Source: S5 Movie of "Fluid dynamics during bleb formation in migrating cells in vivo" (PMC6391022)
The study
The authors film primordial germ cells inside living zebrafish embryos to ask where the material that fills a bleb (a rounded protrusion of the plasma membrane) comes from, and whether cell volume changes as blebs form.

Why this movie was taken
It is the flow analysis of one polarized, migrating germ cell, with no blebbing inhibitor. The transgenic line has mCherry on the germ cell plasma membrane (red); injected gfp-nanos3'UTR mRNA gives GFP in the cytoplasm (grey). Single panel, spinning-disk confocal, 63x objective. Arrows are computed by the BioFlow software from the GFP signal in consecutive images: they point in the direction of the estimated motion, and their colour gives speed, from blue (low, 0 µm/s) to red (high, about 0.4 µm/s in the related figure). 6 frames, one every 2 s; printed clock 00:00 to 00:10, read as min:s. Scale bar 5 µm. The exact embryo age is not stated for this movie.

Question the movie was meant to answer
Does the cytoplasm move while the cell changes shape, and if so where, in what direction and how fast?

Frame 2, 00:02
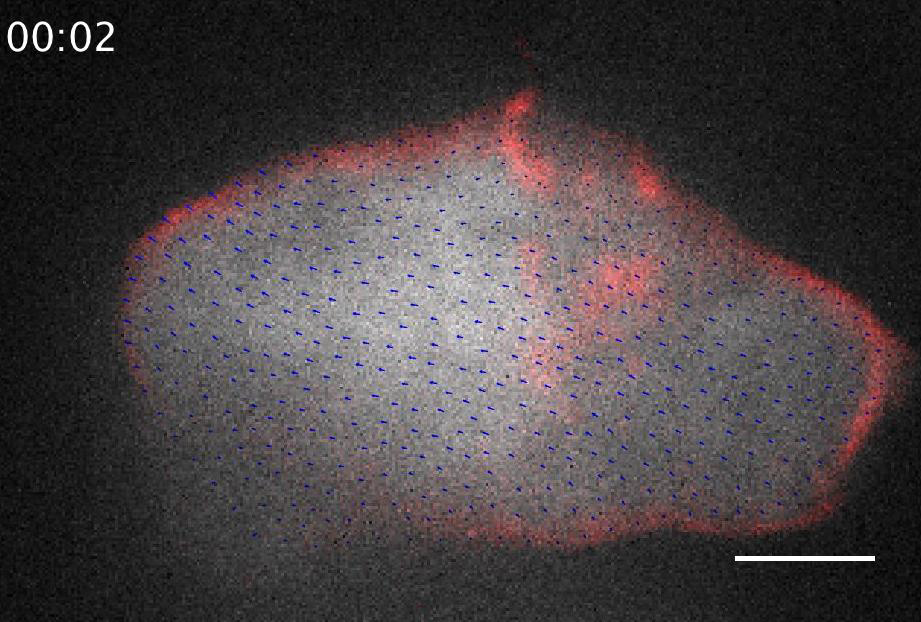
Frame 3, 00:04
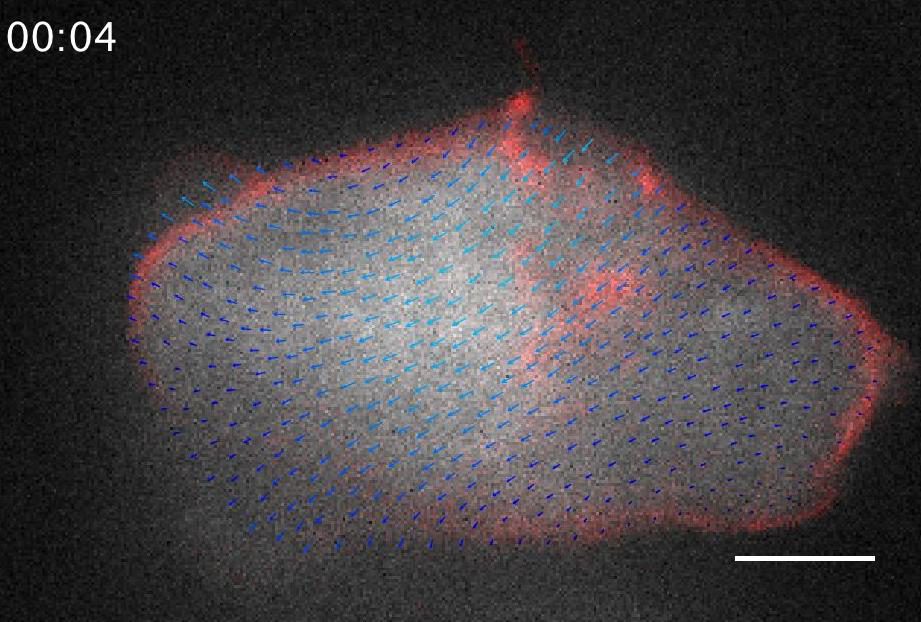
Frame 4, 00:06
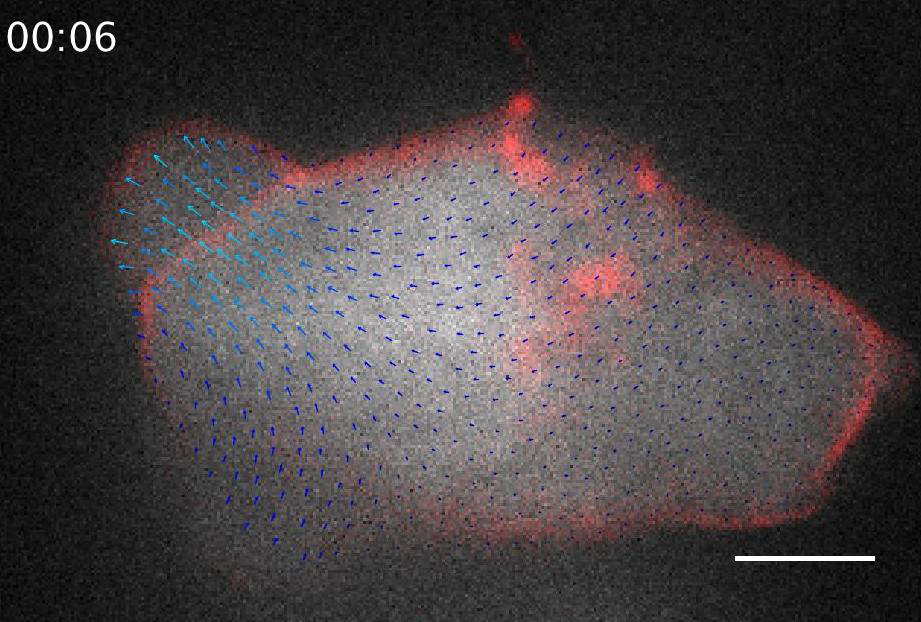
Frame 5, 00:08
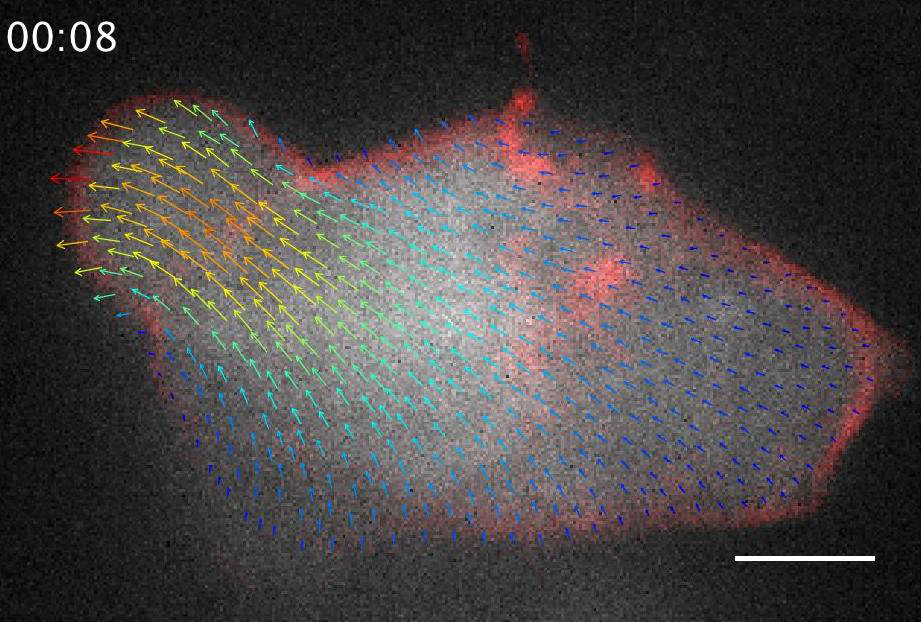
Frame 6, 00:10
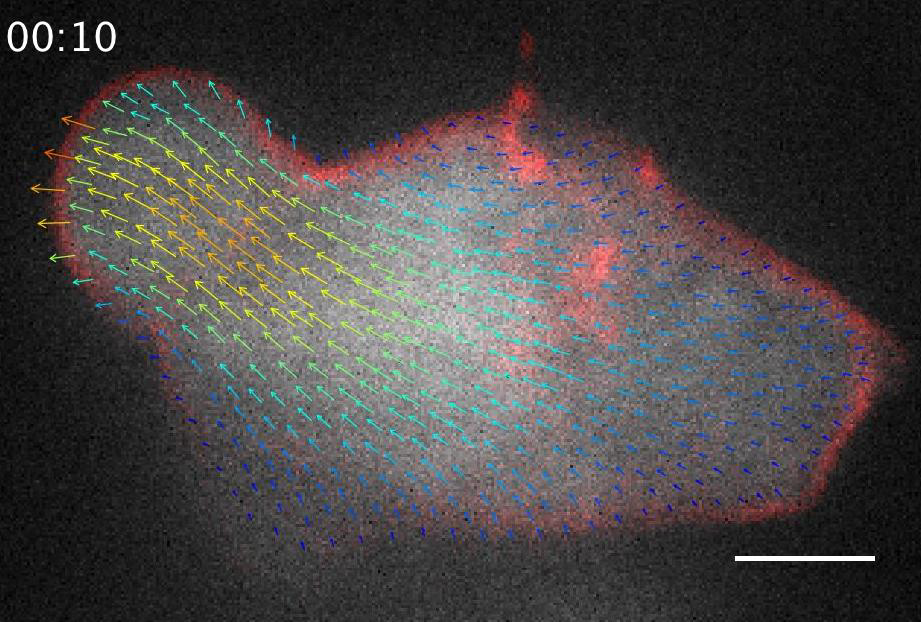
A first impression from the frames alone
Bleb GFP starts dim while the base line is intact and nearly matches the body after the line breaks. Seen: GFP in the bleb is much weaker than behind the base at 00:04 and 00:06, then almost equal at 00:08 to 00:10, in step with loss of the mCherry line and with faster neck flow. Inference: the remnant at the base may act as a partial barrier, so the first filling is by GFP-poor fluid (filtered cytosol or entering water) and bulk cytoplasm follows once the barrier opens. A thin lobe that thickens within the optical section gives the same pattern. This bears directly on where the bleb's contents come from, because early and late filling could differ.

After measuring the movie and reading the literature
New blebs look dim probably because thin
A newly forming bulge on a migrating fish germ cell looks dim and then brightens as it grows; in a second cell, bulges became bright while the old base line was still visible, so a thin bulge in the optical slice is a likelier cause than a filtering barrier, but thickness itself could not be measured.

A bleb is a bulge of membrane that lifts off the cortex and fills with fluid. The first reader saw that this bleb holds little GFP while a membrane-coloured line crosses its base, and nearly matches the body once the line is lost. They suggested a barrier that first passes GFP-poor fluid, and noted that a thin lobe would look the same.

The deciding test, lobe thickness, cannot be run: there is no z-stack or second tracer for these cells. One proxy I tried, rim sharpness, failed as a general rule: within 3 of 5 tracks brightness rises as the rim weakens.

What is seen holds. In the main movie (one bleb) lumen GFP relative to cytoplasm behind the base is 0.27, 0.60, 0.85 and 0.82, while body controls stay flat and there is no drift or blending. The line fades gradually over the same frames. Arrows make the last two values less certain.

The tumbling cell of S6 gives three blebs, followed as four tracks. In two tracks the line fades as GFP rises, as the first reader would expect; with the main bleb that is 3 of 5. In the other two it does not. Bleb 2 starts at 0.93 and reaches about 1.1 with the line visible. On the right of bleb 3 the ratio doubles from 0.47 to 0.96 with the line unchanged. Loss of the line is therefore not required for a bright bleb. These are two blebs of one cell, and neither is airtight: bleb 2's line looks dotted, and bleb 3's right side may be fed sideways by its older left lobe.

Brightness rises with lobe length in 5 of 5 tracks. A small lobe that only partly fills the optical section would do this, and the red haze inside the early main bleb fits a cap cut at a slant. But anything that increases with time would also correlate, so this is consistent with thickness, not proof of it.

The paper reports inflow, no volume gain in 15 cells, and no sign of water entry at the front. Figs 1-3 and S1-S3 were all viewed; none plots bleb GFP over time. Studies in DLD1 cells describe a more fluid bleb interior and osmotic water entry, not a GFP delay tied to a base line in the passages read.

I put the optical-section explanation at about 65%, exposure blur at 15%, filtering at 12% and water entry at 5%. This applies to the four blebs in two cells counted here. A fast z-stack with a second small tracer, taken as a ratio, would settle it.

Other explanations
1. Base remnant filters or delays GFP, then opens (about 12%). For: line fades with brightening in 3 of 5 tracks, including the only polarized cell. Against: 2 of 5 tracks are bright with the line visible, though each has a way round (dotted line; sideways supply). Soluble GFP should pass a mesh of tens of nm (PMC13083957 cites 30-60 nm for cytoplasmic actin); its diffusion should even out a few µm in about a second (established knowledge, not measured). 
2. Water entry diluting the early bleb (about 5%). For: low early GFP. Against: no volume rise in 15 cells and no stirring of GFP; bleb 2 starts at 0.93. Those 5 s, whole-cell volumes would not see a brief local dilution. 
3. Blur from growth within the exposure, or a red/green time offset (about 15%). For: faint double outline at f3-f4, dimmest when newest. Against: bleb 3 left stays at 0.76-0.79 for f33-f36 with little growth. Exposure time is not given; untested. 
4. Frame blending, gain, drift (<3%): checks.

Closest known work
Nearest: PMC6391022 (opened), same cell and question; shows inflow and constant volume, but no bleb GFP time course. What is left as new is only the measured dim-to-bright ratio, probably optical. PMC7817837 (opened, passages): DLD1 blebs, quantum dots more mobile in expanding blebs; mobility, not GFP dilution. PMC13083957 (opened, passages): DLD1 blebs, CaMKII complexes and osmotic water influx; supports local water entry in another cell type, no GFP delay linked to a base remnant in passages read. PMC3989058 (opened, passages): review, poroelastic cytoplasm; direct evidence for local water uptake in bleb-migrating cells lacking. PMC9337749 (opened, passages): nothing matching. PMC12699424 (only a short record, no match). PMC2242777 and PMC2064701 not in the open collection; Taloni et al. not found by search.

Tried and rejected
Rim sharpness as a general index of thickness: it came out against my first reading in 3 of 5 tracks and is dropped as a rule. Frame blending, drift, bleaching: rejected. In-plane area (368 to 397 µm², f2 to f6) with flat total grey: not used, because one plane cannot give volume. Rim fits at f3: too little rim. S1 Movie as a thickness source: mesh of a different cell, no GFP. Tests the claim needs but cannot be run: z-stack thickness, second small tracer, exposure time, arrow-free raw images.

